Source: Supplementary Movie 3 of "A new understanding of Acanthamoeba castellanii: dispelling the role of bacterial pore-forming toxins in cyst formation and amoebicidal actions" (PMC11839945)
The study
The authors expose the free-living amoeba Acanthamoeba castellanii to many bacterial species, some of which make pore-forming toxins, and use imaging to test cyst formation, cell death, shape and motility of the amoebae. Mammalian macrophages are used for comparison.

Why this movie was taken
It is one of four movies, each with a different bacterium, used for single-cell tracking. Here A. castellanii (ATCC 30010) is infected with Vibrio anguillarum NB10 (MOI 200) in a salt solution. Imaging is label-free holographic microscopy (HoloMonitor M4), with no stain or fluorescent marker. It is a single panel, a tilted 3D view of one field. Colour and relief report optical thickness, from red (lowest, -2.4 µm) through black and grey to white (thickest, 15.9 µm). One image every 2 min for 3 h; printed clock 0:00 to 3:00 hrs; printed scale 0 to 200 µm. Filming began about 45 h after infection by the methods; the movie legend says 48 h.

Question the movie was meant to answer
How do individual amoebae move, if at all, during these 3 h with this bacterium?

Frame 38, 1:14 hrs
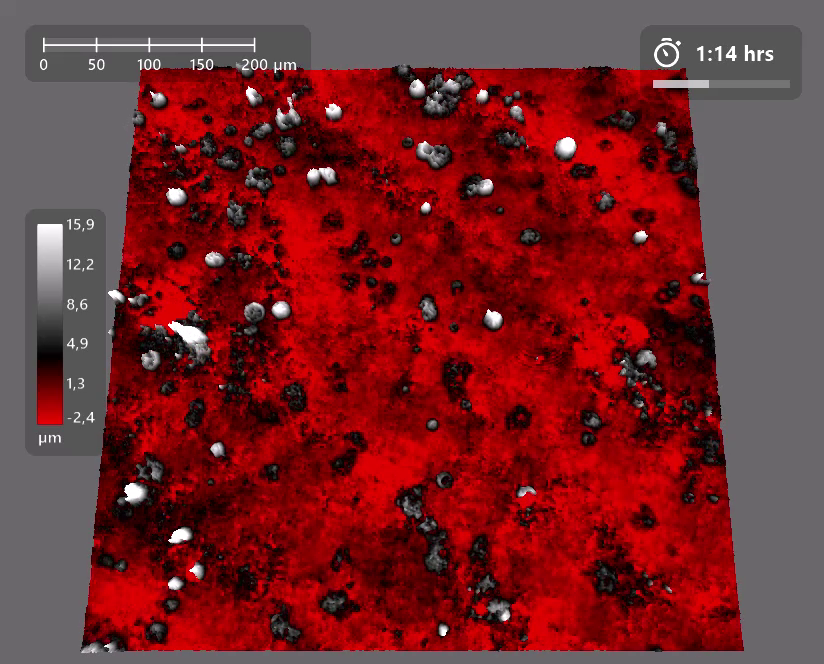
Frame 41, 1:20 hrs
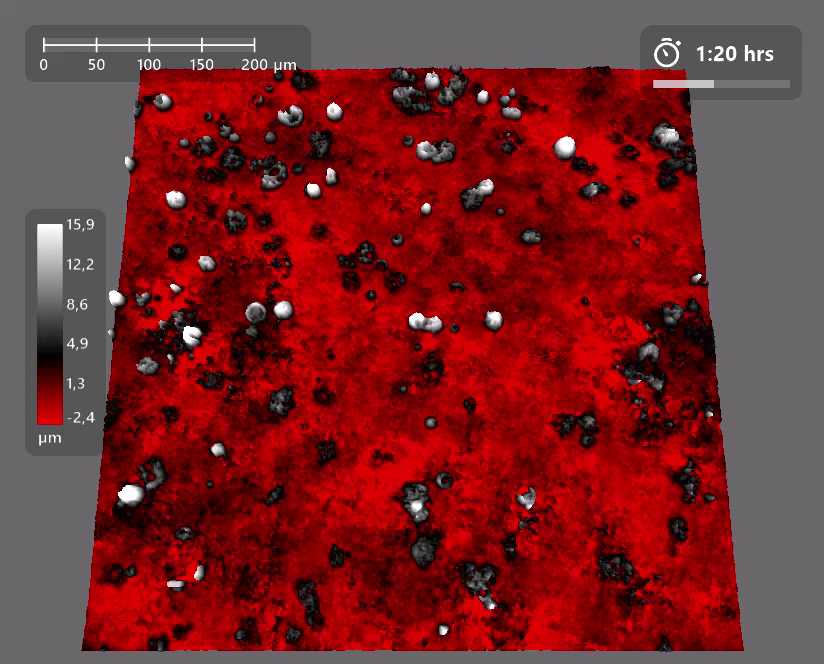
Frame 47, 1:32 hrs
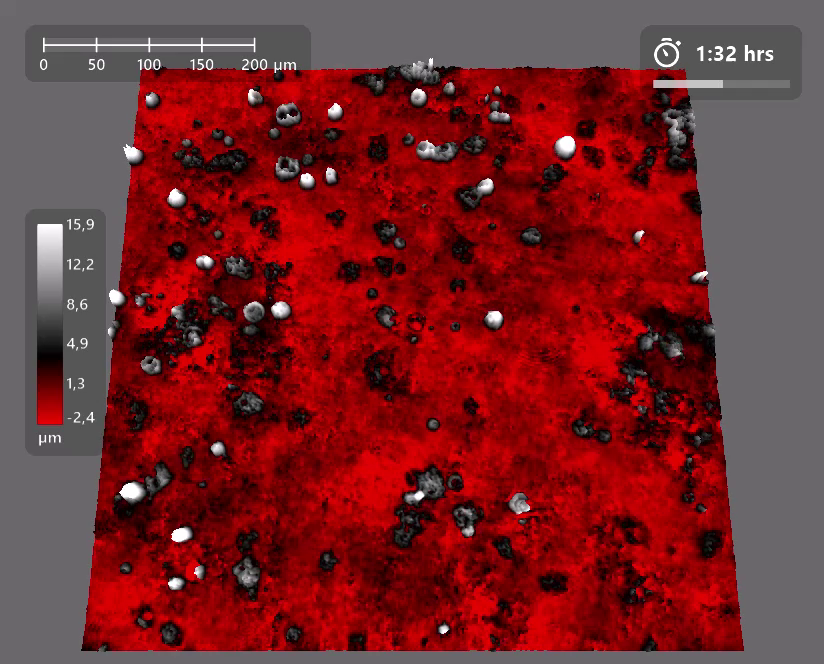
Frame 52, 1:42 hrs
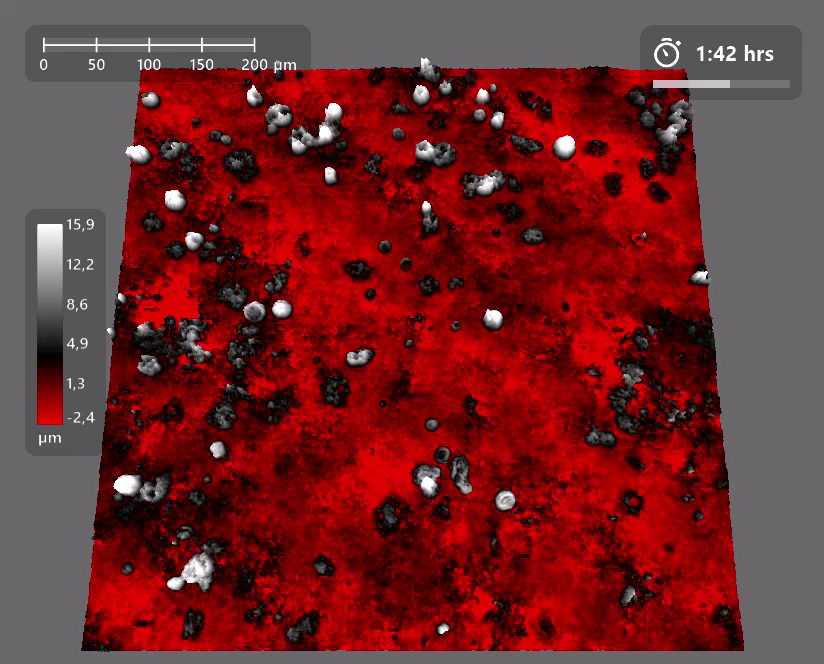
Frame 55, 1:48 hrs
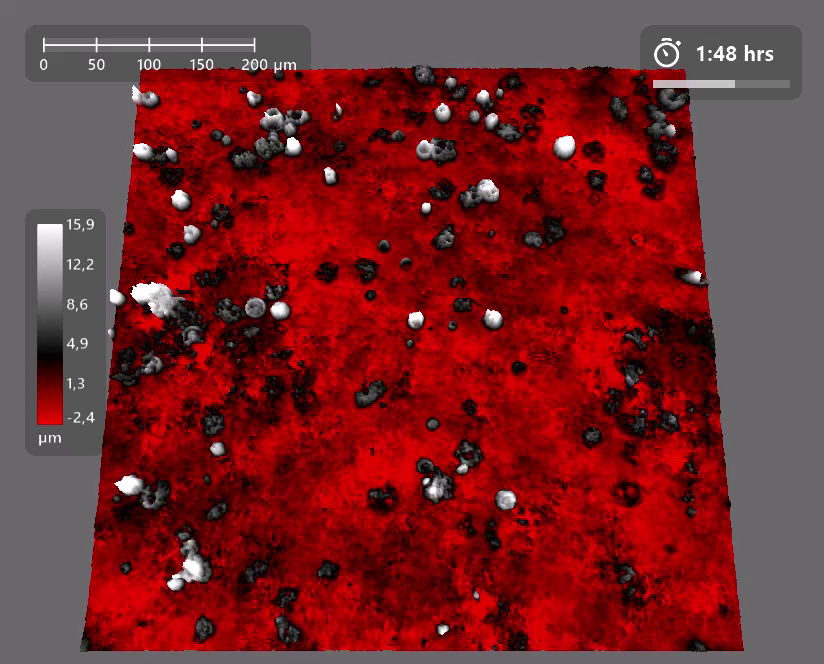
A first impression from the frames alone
A crawling amoeba keeps one compact, optically thick body at its trailing rim for nearly 2 h: a possible bacterial 'backpack'. Seen: the thick body holds a rear position while the amoeba reshapes, joins a cluster (about 1:32), leaves it (1:52 to 2:06) and reaches another group (2:12 onward). Chance overlap is very unlikely. Established: Acanthamoeba has been described collecting motile bacteria into an aggregate at its rear ('backpacking') before ingesting them, and V. anguillarum is a motile bacterium. Inference: the load could be such a backpack, which would mean prey trapping persists after two days. It could equally be an adherent dead cell or cyst, or a thick uroid of the same cell. Against a feeding backpack, I never see it grow, shrink or get ingested.

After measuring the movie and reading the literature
An amoeba tows a round body behind it
One crawling amoeba drags a compact round body about 8-10 µm wide at its rear for almost two hours; it looks more like one of the rounded cells lying free in the same dish than like a pile of trapped bacteria, but nothing was stained to prove it.

What was not tested comes first: no stain or bacterial label exists here, and the load was never seen to attach or detach. Its identity is therefore inferred, and the firm finding concerns one amoeba.

Two days after mixing with Vibrio anguillarum, many amoebae in the dish have rounded up, encysted or died, while others crawl. One crawler enters at the near edge with a bright compact body on its rim. After undoing the tilt, I confirm what the first reader saw: the body stays with it from frame 35 to 91, 112 minutes and about 325 µm. It lies behind the direction of travel in 47 of 47 measured frames from frame 42, although any towed object would tend to, and the amoeba made only modest turns. The amoeba reshapes, passes the lower cluster and pauses beside the thick round cell without losing it. A nearby immobile body does not drift comparably.

In the B. thuringiensis movie one amoeba carries a bright knob on its trailing, far side in 30 of 30 measured frames. It moved slowly and the tilted view exaggerates height on that side, so I count it as a weak repeat, 1 of 3 movies.

What is the load? The reader's lead idea was a 'backpack' of trapped bacteria. Nothing favours it over simpler choices. The load is round and about 8 µm wide in frames 54-67, and three of seven immobile free spheres in the field match that size. The paper shows that rounded, cyst-wall-positive or dye-permeable amoebae are common with this bacterium. I infer, at about 60%, a small dead or encysting cell stuck to the amoeba and dragged.

Several measurements go against this. The load is joined to the amoeba in 43 of 44 frames, as a thick tail of the cell itself would be (22%). It is smaller than the paper's stained cysts. Its width steps from 8.0 to 9.7 µm near frame 68, when the carrier slows and meets other amoebae, so 'never grows' is not quite right; a growing backpack is not excluded (13%).

The paper's passages, figures and supplements for this experiment do not mention carried bodies. Bacterial aggregates on Acanthamoeba and amoebae towing particles are known. What is left is one long, timed example with an unproven load. It is real, modest and probably ordinary adhesion. Its main use is as a caution for trackers that may merge tower and load. A cyst-wall stain with labelled bacteria would settle it.

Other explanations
1. The carrier's own thick uroid or bleb, about 22% (raised). For: always at the rear; joined to the cell in 43 of 44 frames; merges with cell brightness in frames 37-41; widens when the cell thickens at frame 68; the Movie 4 knob could be the same thing. Against: sharp round outline for over an hour; 3-5 times brighter than the cell; free spheres of the same look exist.
2. Bacterial backpack, about 13%. For: rear location; motile bacterium at high MOI; known phenomenon in Acanthamoeba; the width step could be accretion. Against: compact round shape matching free unattached spheres; width constant to about 0.6 µm before frame 68; no ingestion or shedding seen. Not excluded: no bacterial label. The B. thuringiensis case does not discriminate, since that species can be motile too (established knowledge).
3. Overlap, lighting or projection artefact, under 3%. Against: co-migration over frames 35-91, with the load on the near side, opposite to the projection lean.
4. Other or unknown, about 2%.

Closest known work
Nearest: PMC10482376 (opened at matched passages): C. jejuni aggregates on the surface of A. castellanii before uptake; it attributes 'backpacking' of L. monocytogenes, concluded to be driven by amoeba locomotion, to de Schaetzen et al. 2022 PNAS, which my search did not return and I did not read. Same: material held on Acanthamoeba. Differs: identified bacteria there, an unstained round body here.
PMC6364505 (opened at matched passages): Dictyostelium picks up and moves microparticles by unspecific adhesion. Same: passive towing by an amoeboid cell. Differs: another amoeba, artificial cargo.
PMC9806144 (opened at matched passages): Acanthamoeba, ATCC 30010 included, aggregate and encyst on contact lenses. Differs: aggregates, no single-cell towing in the passages read.
Left as new: one timed, long-distance example in A. castellanii of a probable cell-like load at the rear, of unproven identity.

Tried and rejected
A purely automatic track jumped at frames 40, 48 and 50, so those were corrected or excluded. The search for co-moving bright bodies mostly returned thick amoebae with bright rims, rejected on the galleries. Drift, near-edge lighting and chance overlap were tested and rejected. Area proved sensitive to foreshortening, so growth was retested by width; one step remained. The capped shape mask was replaced by an uncapped one: the round shape held for frames 54-67, less cleanly elsewhere. A test for a gap between load and amoeba did not support separateness (1 of 44 frames). The literature searches found no paper on Acanthamoeba towing cysts or dead cells; open-access coverage is limited.

